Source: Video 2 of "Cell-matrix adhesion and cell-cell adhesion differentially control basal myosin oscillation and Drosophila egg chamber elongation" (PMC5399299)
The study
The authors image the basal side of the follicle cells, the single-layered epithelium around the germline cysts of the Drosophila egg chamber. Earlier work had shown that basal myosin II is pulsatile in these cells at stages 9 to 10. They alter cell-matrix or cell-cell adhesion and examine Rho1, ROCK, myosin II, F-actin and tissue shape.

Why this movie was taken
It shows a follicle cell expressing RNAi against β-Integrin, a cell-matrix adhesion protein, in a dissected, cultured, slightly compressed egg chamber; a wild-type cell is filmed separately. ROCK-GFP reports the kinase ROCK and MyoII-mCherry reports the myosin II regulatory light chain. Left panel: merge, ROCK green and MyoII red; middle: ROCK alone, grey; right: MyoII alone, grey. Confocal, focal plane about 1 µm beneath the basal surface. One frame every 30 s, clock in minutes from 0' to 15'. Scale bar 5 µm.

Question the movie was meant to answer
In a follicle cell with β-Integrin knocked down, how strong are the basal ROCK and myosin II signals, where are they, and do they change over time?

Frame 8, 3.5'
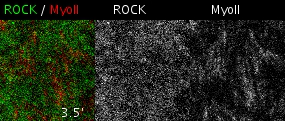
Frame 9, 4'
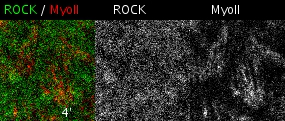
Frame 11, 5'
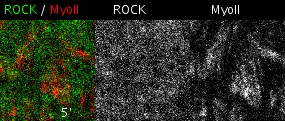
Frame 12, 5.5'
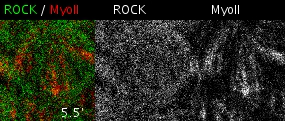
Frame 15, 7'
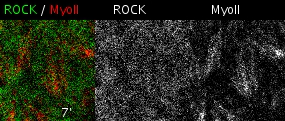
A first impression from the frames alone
Basal myosin sites gain and lose signal out of step within one apparent cell. Seen: after a partly shared gain at 4' to 5', the cluster dims by 5.5' while the oblique strand keeps brightening to 6'. At 9' to 9.5' the strand is dense while the cluster thins. At 12.5' to 13' the cluster is the main remaining site while the bundle and strand are hazy. At 15' the cluster loosens while the bundle stays sharp. Established: basal myosin in wild-type follicle cells at these stages pulses, and basal bundles are normally anchored to the matrix by integrins. Inference: integrin anchorage may do more than set myosin level. It may couple bundles mechanically so they fire as one unit, and with less of it each bundle becomes a semi-independent contractile element. The main alternative is that the sites belong to different cells, which would be out of step anyway.

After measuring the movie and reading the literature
Out-of-step myosin patches lie in different cells
In one integrin-depleted tissue movie, one of three myosin patches brightens and fades out of step with the others, but the authors' own hand-drawn outline puts the three patches in more than one cell, and normal neighbouring cells are already known to pulse out of step.

Two limits come first. The movie has no membrane marker, so no test here can fix which cell each site belongs to, and nothing here tests a cause. It is also one movie.

Follicle cells pulse myosin on their basal side. The first reader saw three myosin sites in an integrin-knockdown movie change at different times and asked whether lost anchorage lets bundles of one cell fire independently.

Seen: one of three sites is out of step. In hand-tracked regions the central cluster peaks at 5' (60) and falls to 45 by 5.5', while the oblique strand rises from 46 to 62 by 6', stays high at 9'-10' and falls to 7 by 15'. Sharpness is flat at 5'-6'. Against the reading, the left bundle is in step with the cluster (0.75, surrogate p 0.003), and even without the main pulse the three pairs correlate at 0.41-0.55. ROCK rises at 4'-5' inside and outside the outlined cell, so a field-wide focus change may add to the shared gain. Late haze coincides with poor focus.

Seen: Fig. 2e prints this movie with one cell outlined. Transcribed by eye to 6', the outline holds the cluster and excludes the strand and bundle (1 of 3 inside), and 4-pixel shifts barely matter. The paper says such outlines were manual. This meets the first refutation test, as strong but not absolute evidence.

The second test, equal asynchrony in single wild-type cells, is not secured. In the one outlined wild-type cell, 2 of 3 site pairs are not in step, but with 15 frames neither differs from chance (p 0.26 and 0.92). Between central and side patches in other movies, 2 of 3 show no synchrony and Talin RNAi is undecided; their cell identity is not outlined. No comparison showed lower coupling with less anchorage.

Inference: the sites lie in different cells (about 87%), and the strand's timing is ordinary neighbour asynchrony (about 75%). The bundle's synchrony across the outline counts against the second part.

Nearest known work: a review states that contractions are non-synchronous between cells, citing He et al. 2010. A 2020 study of membrane-marked integrin mutant cells reports more stochastic pulsing and proposes that integrins limit it. Figures 2, 3, 5, 7 and Supplementary Fig. 6 show no analysis of timing between bundles. What remains new is one strand in one movie, which cannot support the proposed coupling role.

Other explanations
(1) One cell whose bundles are uncoupled by integrin loss: about 4%. For: the outline is hand drawn; cluster and bundle share a pulse across it; PMC7263567 reports more stochastic pulsing in integrin mutant cells; wild-type within-cell asynchrony is not statistically secured here. Against: the outline; in-step sites are not uncoupled sites; cluster top and bottom halves stay together (r 0.82). Left and right halves are weaker (0.49), which is mildly for it.
(2) Focus, tilt or drift gives most of the timing difference: about 15%. For: field-wide ROCK rise at 4'-5', low sharpness at frames 26-28, drift, and a basal signal that fades within about 1 micrometre of depth in Supplementary Fig. 6b. Against: sharpness is flat (0.35-0.37) at 5'-6' while cluster falls and strand rises.
(3) Noise only: very unlikely for cluster against strand at 5'-10' (differences of 15-35 units against 2-4 sampling error).
(4) One cell with normal within-cell phase differences: about 6%. For: wild-type apex peaks at 5', right body at 7' in one outlined cell, all three sites inside the outline (fractions 0.98-1.0). Against: the Fig. 2e outline; r -0.53 and -0.07 there give surrogate p 0.26 and 0.92.

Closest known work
Nearest: PMC7961075 (opened, passages), a review stating that basal contractions are non-synchronous between cells (citing He et al. 2010) and that coupling between neighbours is unclear. Same: asynchrony between neighbours. Differs: not integrin knockdown. PMC7263567 (opened, passages): membrane-marked integrin mutant follicle cells, shorter and more stochastic oscillation, detached fibres still oscillate, integrins proposed to minimise stochasticity. Differs: no bundle-to-bundle correlation in passages read. PMC5865161 (opened, passages): ROCK travels from cell edge to centre in normal cells. PMC4759631 (opened, passages): asynchronous oscillations in a model with raised myosin kinase. PMC7174421 (opened, passages): filopodia link neighbouring cells; nothing on timing in passages read. He et al. 2010 was not found or read. Left as new: only that one strand is out of step beside an integrin RNAi cell, one movie.

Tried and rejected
First script failed on a library argument. ROCK average as a border proxy: no usable border. Cluster halves: top-bottom r 0.82, left-right 0.49 (0.64 in frames 8-31). Talin RNAi central bundle top-bottom r 0.57 (jitter 0.30-0.75), Paxillin left-right 0.50, wild-type sites -0.48 to 0.65: no sign that anchorage loss lowers coupling, with different region layouts. Surrogate tests: cluster-bundle synchrony significant (p 0.003); cluster-strand (p 0.44), strand-bundle (0.53, p 0.19) and all three wild-type pairs (p 0.18-0.92) not. So my earlier stress on wild-type within-cell anticorrelation was too strong and is withdrawn to 'not secured'. My earlier '3 of 3 movies' is cut to 2 of 3, and best-explanation probability lowered. Without the main pulse (frames 12-31) the three pairs correlate at 0.41-0.55, which is against strong asynchrony. Literature searches found no bundle-synchrony study in integrin-deficient follicle cells; limited search.

